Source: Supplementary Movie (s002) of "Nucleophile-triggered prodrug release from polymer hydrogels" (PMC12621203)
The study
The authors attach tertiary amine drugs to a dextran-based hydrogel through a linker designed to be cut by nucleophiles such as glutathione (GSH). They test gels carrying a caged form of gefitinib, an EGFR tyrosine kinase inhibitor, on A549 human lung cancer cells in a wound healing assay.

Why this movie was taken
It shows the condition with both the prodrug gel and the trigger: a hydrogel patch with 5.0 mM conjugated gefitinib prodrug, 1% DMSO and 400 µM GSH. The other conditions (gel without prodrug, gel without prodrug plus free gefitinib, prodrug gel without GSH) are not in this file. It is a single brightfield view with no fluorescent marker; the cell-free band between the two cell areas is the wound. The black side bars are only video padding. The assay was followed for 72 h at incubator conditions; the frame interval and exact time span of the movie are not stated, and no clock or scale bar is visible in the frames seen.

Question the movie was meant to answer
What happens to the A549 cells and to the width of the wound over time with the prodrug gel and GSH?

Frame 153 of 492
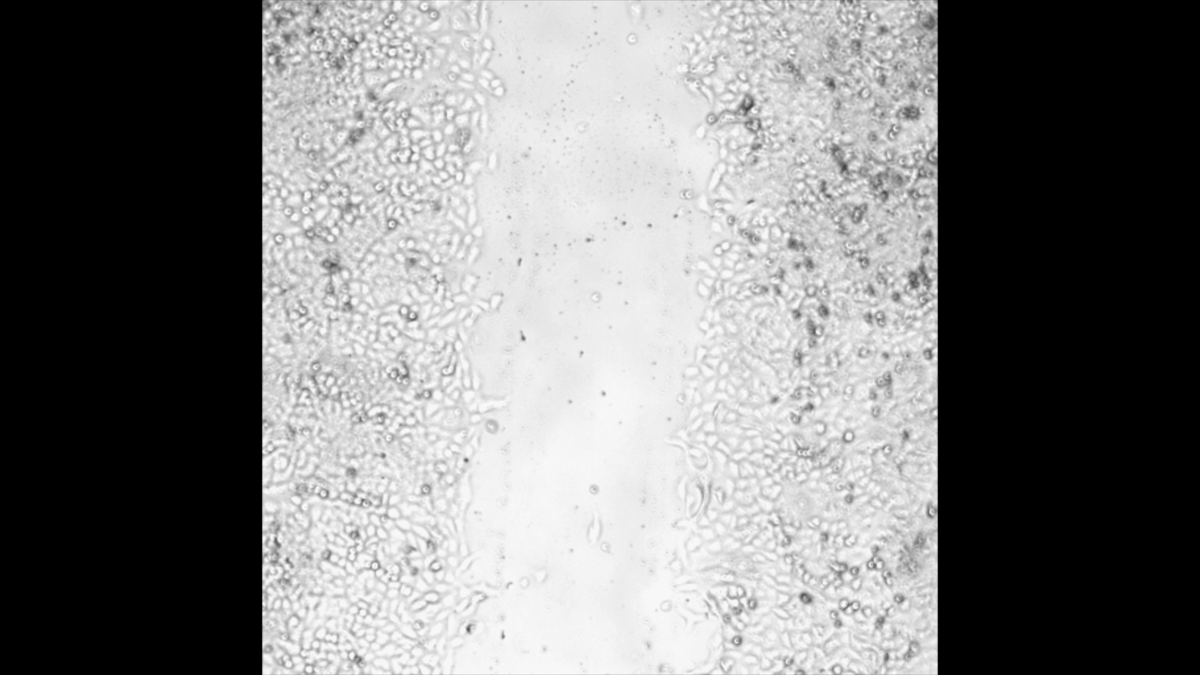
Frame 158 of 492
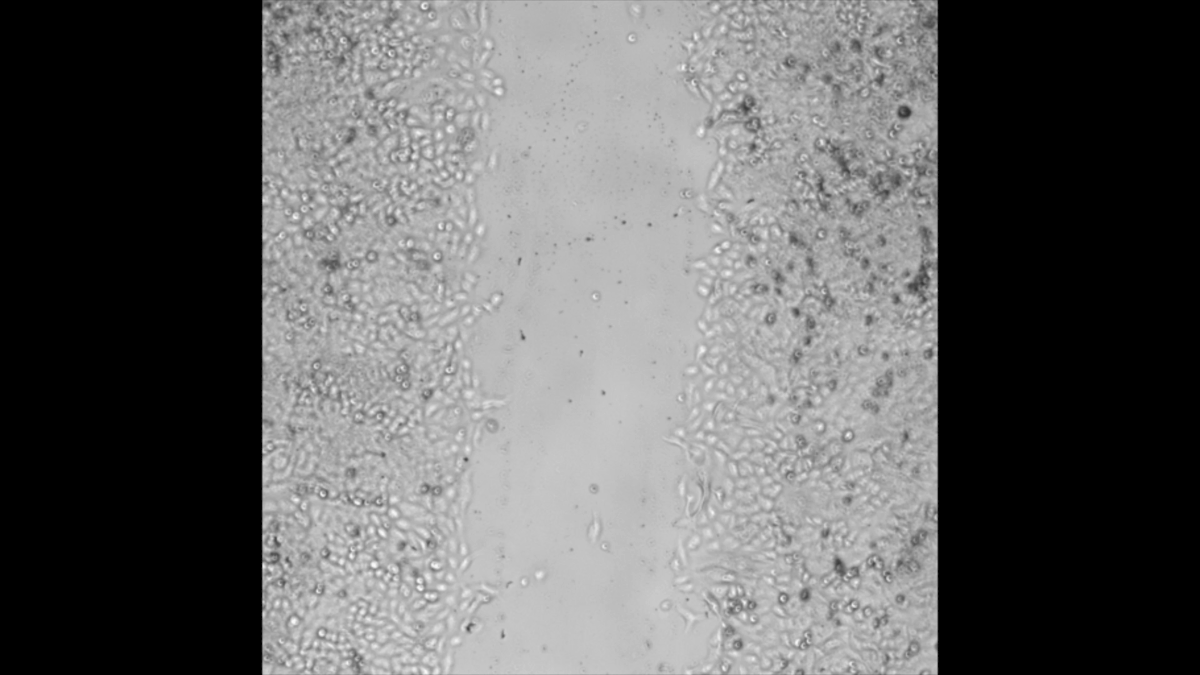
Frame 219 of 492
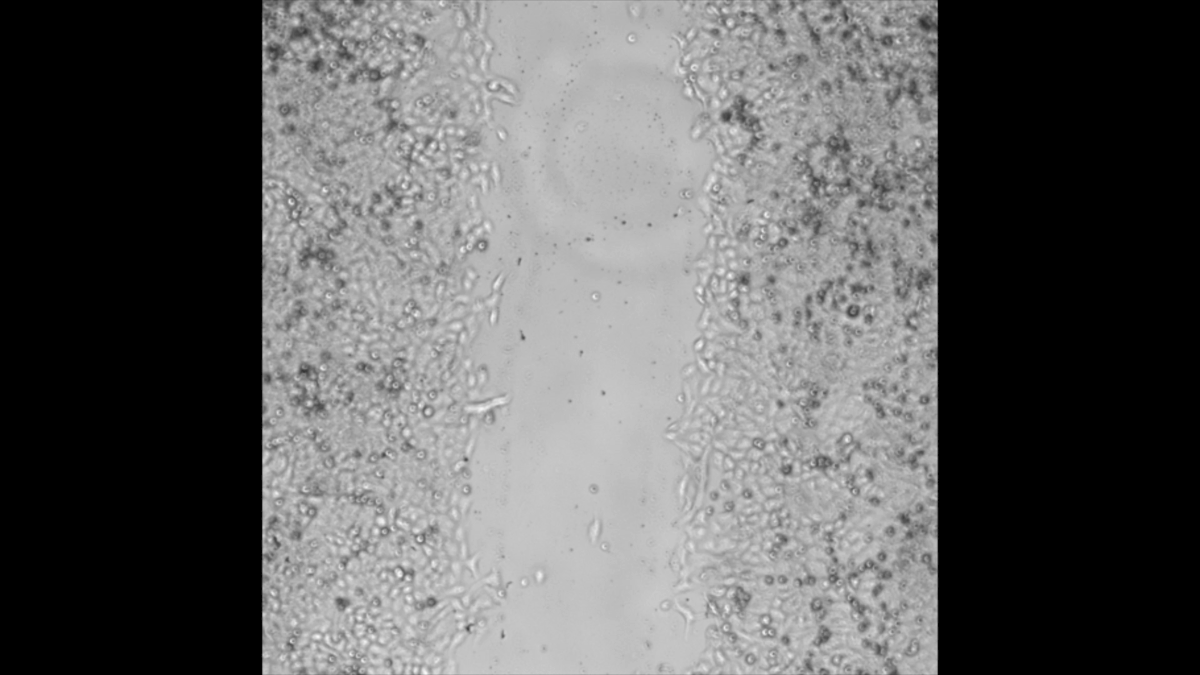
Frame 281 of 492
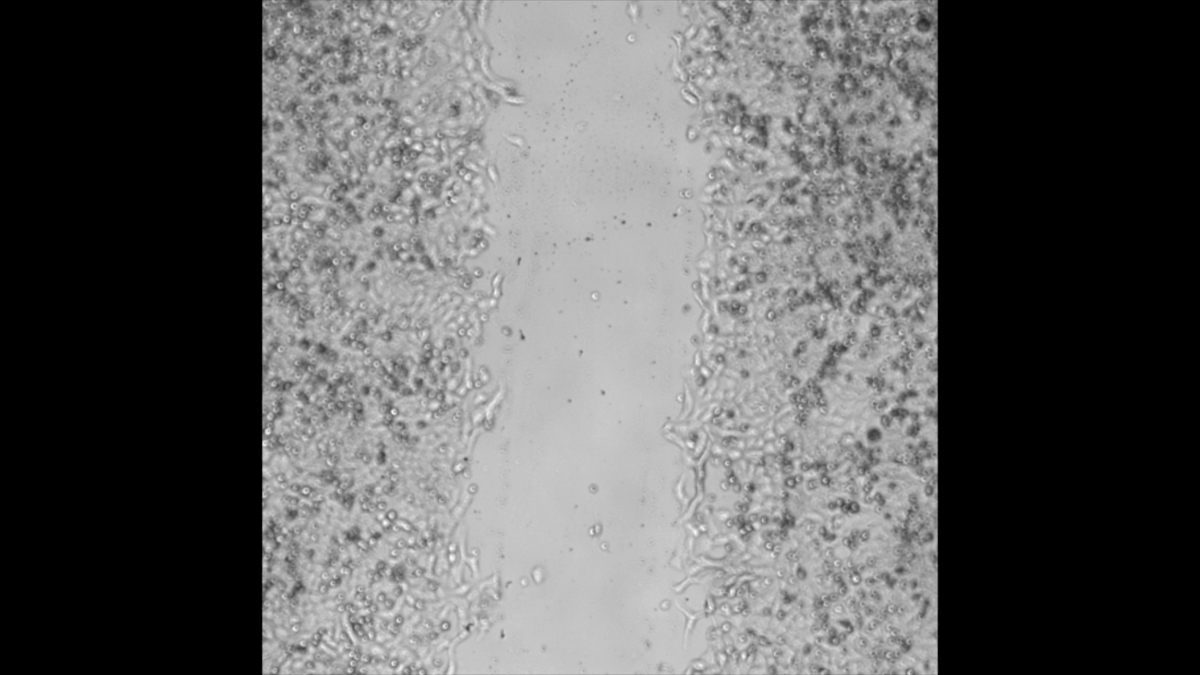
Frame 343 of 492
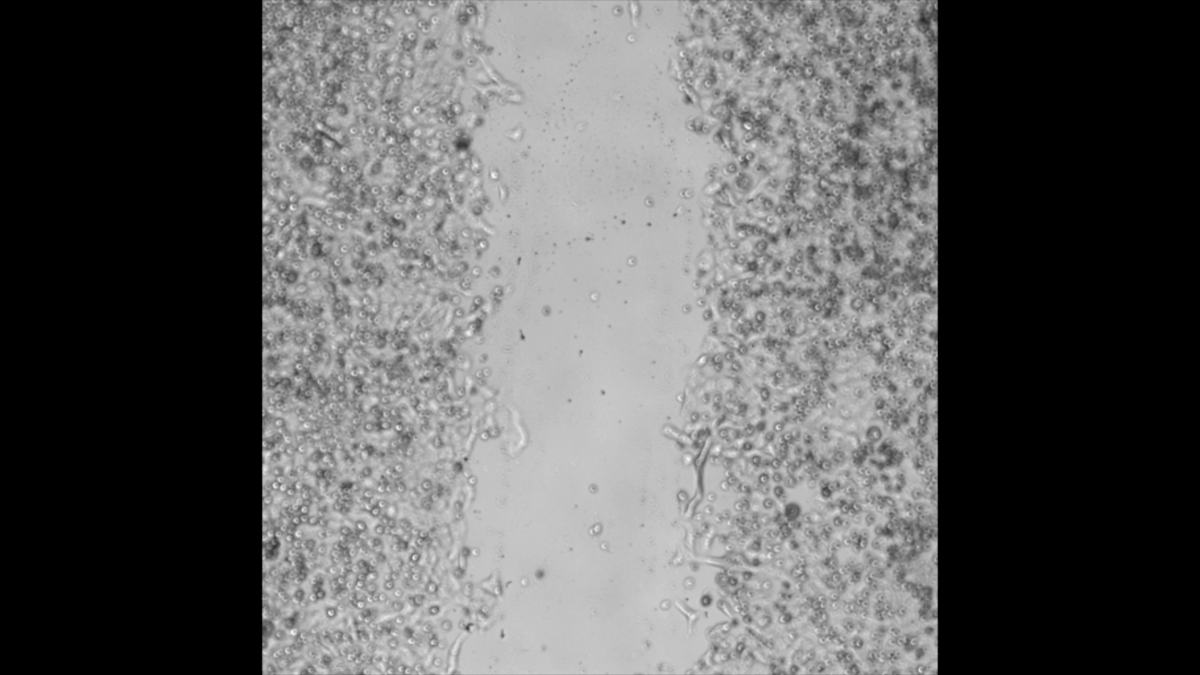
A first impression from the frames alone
Cells beside the wound stay spread longer than cells inside the sheet. Seen: in the right close-ups a strip of bright, spread cells borders the wound while dark, round cells crowd the region behind it from about frame 158. The boundary moves toward the wound by 281, and many extended edge cells round only after the interior. Inference: a drug arriving uniformly would not by itself give this order. Edge cells may be protected by lower crowding, greater spreading and integrin signalling, or better access to nutrients. The interior may instead be dying of density. Whether the cause is density or drug changes how the assay is read.

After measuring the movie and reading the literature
Dark round cells crowd the wound rim later
In the one movie of this drug-gel wound assay, dark round cells pile up inside the cell sheet roughly ten hours before they do in the rim beside the wound, but the image cannot show whether the flat cells inside really died sooner, or why.

Two needed tests cannot be run here: a control movie and a death or focus readout. Whether edge cells truly outlive interior cells, and whether the drug matters, therefore stays open.

What is seen is a lag in dark round bodies. The movie holds 72 distinct images, about one per hour if it spans the 72 h assay. Brightness drops at frame 158, just where the first reader saw dark cells appear, so I scaled every image to the empty wound. Bodies then rise later beside the wound than deep in the sheet in 21 of 24 strips, by a median of 11 h on the left and 10.5 h on the right; three strips go the other way. The lag holds at every threshold in all six side-thirds, and the zones converge by about h54. The interior was already darker at h8-13 in 17 of 24 strips.

Do flat cells also last longer at the rim? In shuffled windows matched for low debris, at h34-42, I could see them in 20 of 24 edge windows and 6 of 24 interior ones. But 14 interior windows were unreadable and only four, all on the left, clearly lacked flat cells. Interior readability had already dropped from 10 of 12 at h5 to 5 of 12 at h20, before most bodies appeared. A thick or defocused sheet would do this without death. At least one deep island stayed flat to about h50.

Is it density? My measurements disagree. With a crude cell count matched, rim patches still darken later in 12 of 12 comparisons, which speaks against density alone. With early darkness controlled, distance no longer predicts timing significantly on either side, which speaks against a pure position effect but may over-correct. On the right, the size of the rise keeps a distance effect. Newly colonised ground is not the whole answer, since patches 60-90 px back also lag.

I favour build-up on an older, thicker, debris-seeded interior, with a thinned rim catching up during general collapse, at about 45%. The bodies are mostly attached, and dark bodies are visible at 72 h in the no-prodrug and no-GSH panels, so part of it needs no released drug. Edge protection remains at about 25%.

The paper reports closure only. The nearest paper opened, on crowding-driven extrusion, concerns other epithelia without drug or wound. What is new is the lag in one well. Control movies, z-stacks, a death reporter and seeding series would decide.

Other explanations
1. Edge position protects cells (spreading, integrin/ERK signalling, medium access): about 25%. For: matched-count lag in 12 of 12 settings; flat cells visible in 20/24 edge v 6/24 interior windows. Against: no significant timing effect after initial darkness; most interior windows unreadable; one interior flat island survives as late. No signalling test.
2. Optical: a thin rim is readable, a thick or defocused interior hides equally healthy cells: about 20%. For: interior readability falls 10/12 to 5/12 by h20, before the body rise; brightness switch at 158. Against: explains lost flat texture, not the later rise of countable bodies at the rim.
3. New ground: edge bands move into ground that was wound at h0, so bodies had no time to collect (part of the remaining 10%). For: each margin advanced about 45-55 px. Against: patches 60-90 px from the h36 edge, mostly on original ground, still lag (median L 36 v about 27 h, R 37 v about 25 h).
4. Drug gradient from the patch (also in the remaining 10%). For: right side darker. Against: lag mirrors across the wound; patch position unknown.
Drug versus no drug cannot be separated here.

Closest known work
Nearest opened: PMC12571905 (passages): crowding makes live MDCK epithelial cells extrude and then die. Same: crowded regions lose cells on top. Different: no wound, EGFR inhibitor or A549. PMC11378474 (passages): review of jamming and live-cell extrusion in overcrowded monolayers; same differences. PMC10912784 (passages): edge and centre cells of epithelial colonies respond differently to interferon; same position effect, different stimulus, and edge cells are MORE responsive. PMC6085389 (passages): A549 is EGFR wild type and gefitinib-resistant, 72 h IC50 12.21 uM, few dead at 20 uM/24 h; no spatial analysis. PMC4208362 (search hit, not opened). Left as new: only the roughly 10 h rim lag of dark bodies in this one well; its cause is open. Ten searches found no such map for gefitinib and A549, which is weak evidence of absence.

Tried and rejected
My first draft said flat interior cells persist generally under the bodies; blind windows showed them in only 6 of 24, so I withdrew that and keep single examples. It also leaned on density; count-matching went against that. Raw timing-distance rho L -0.33, R -0.27; after crude crowding -0.27, -0.24 (row-bootstrap intervals exclude 0); after early darkness intervals include 0. Crowding at matched distance: right rho -0.29 (p 0.003), left -0.11 n.s..
Bare-hole detector failed its positive control: it missed a visible hole on the right at h48. Hour-to-hour texture correlation was no clean arrest marker: on the right the rim was the more static at h18-35 (0.77-0.88 v 0.72-0.77), late values rise everywhere. Fixed thresholds in a check were uninformative where already exceeded at h10. The first hours of the edge bands are inflated by scratch debris (dark 14-22% at h0). Random labelled windows superseded by the shuffled ones. Drift at most about 5 px, registered.

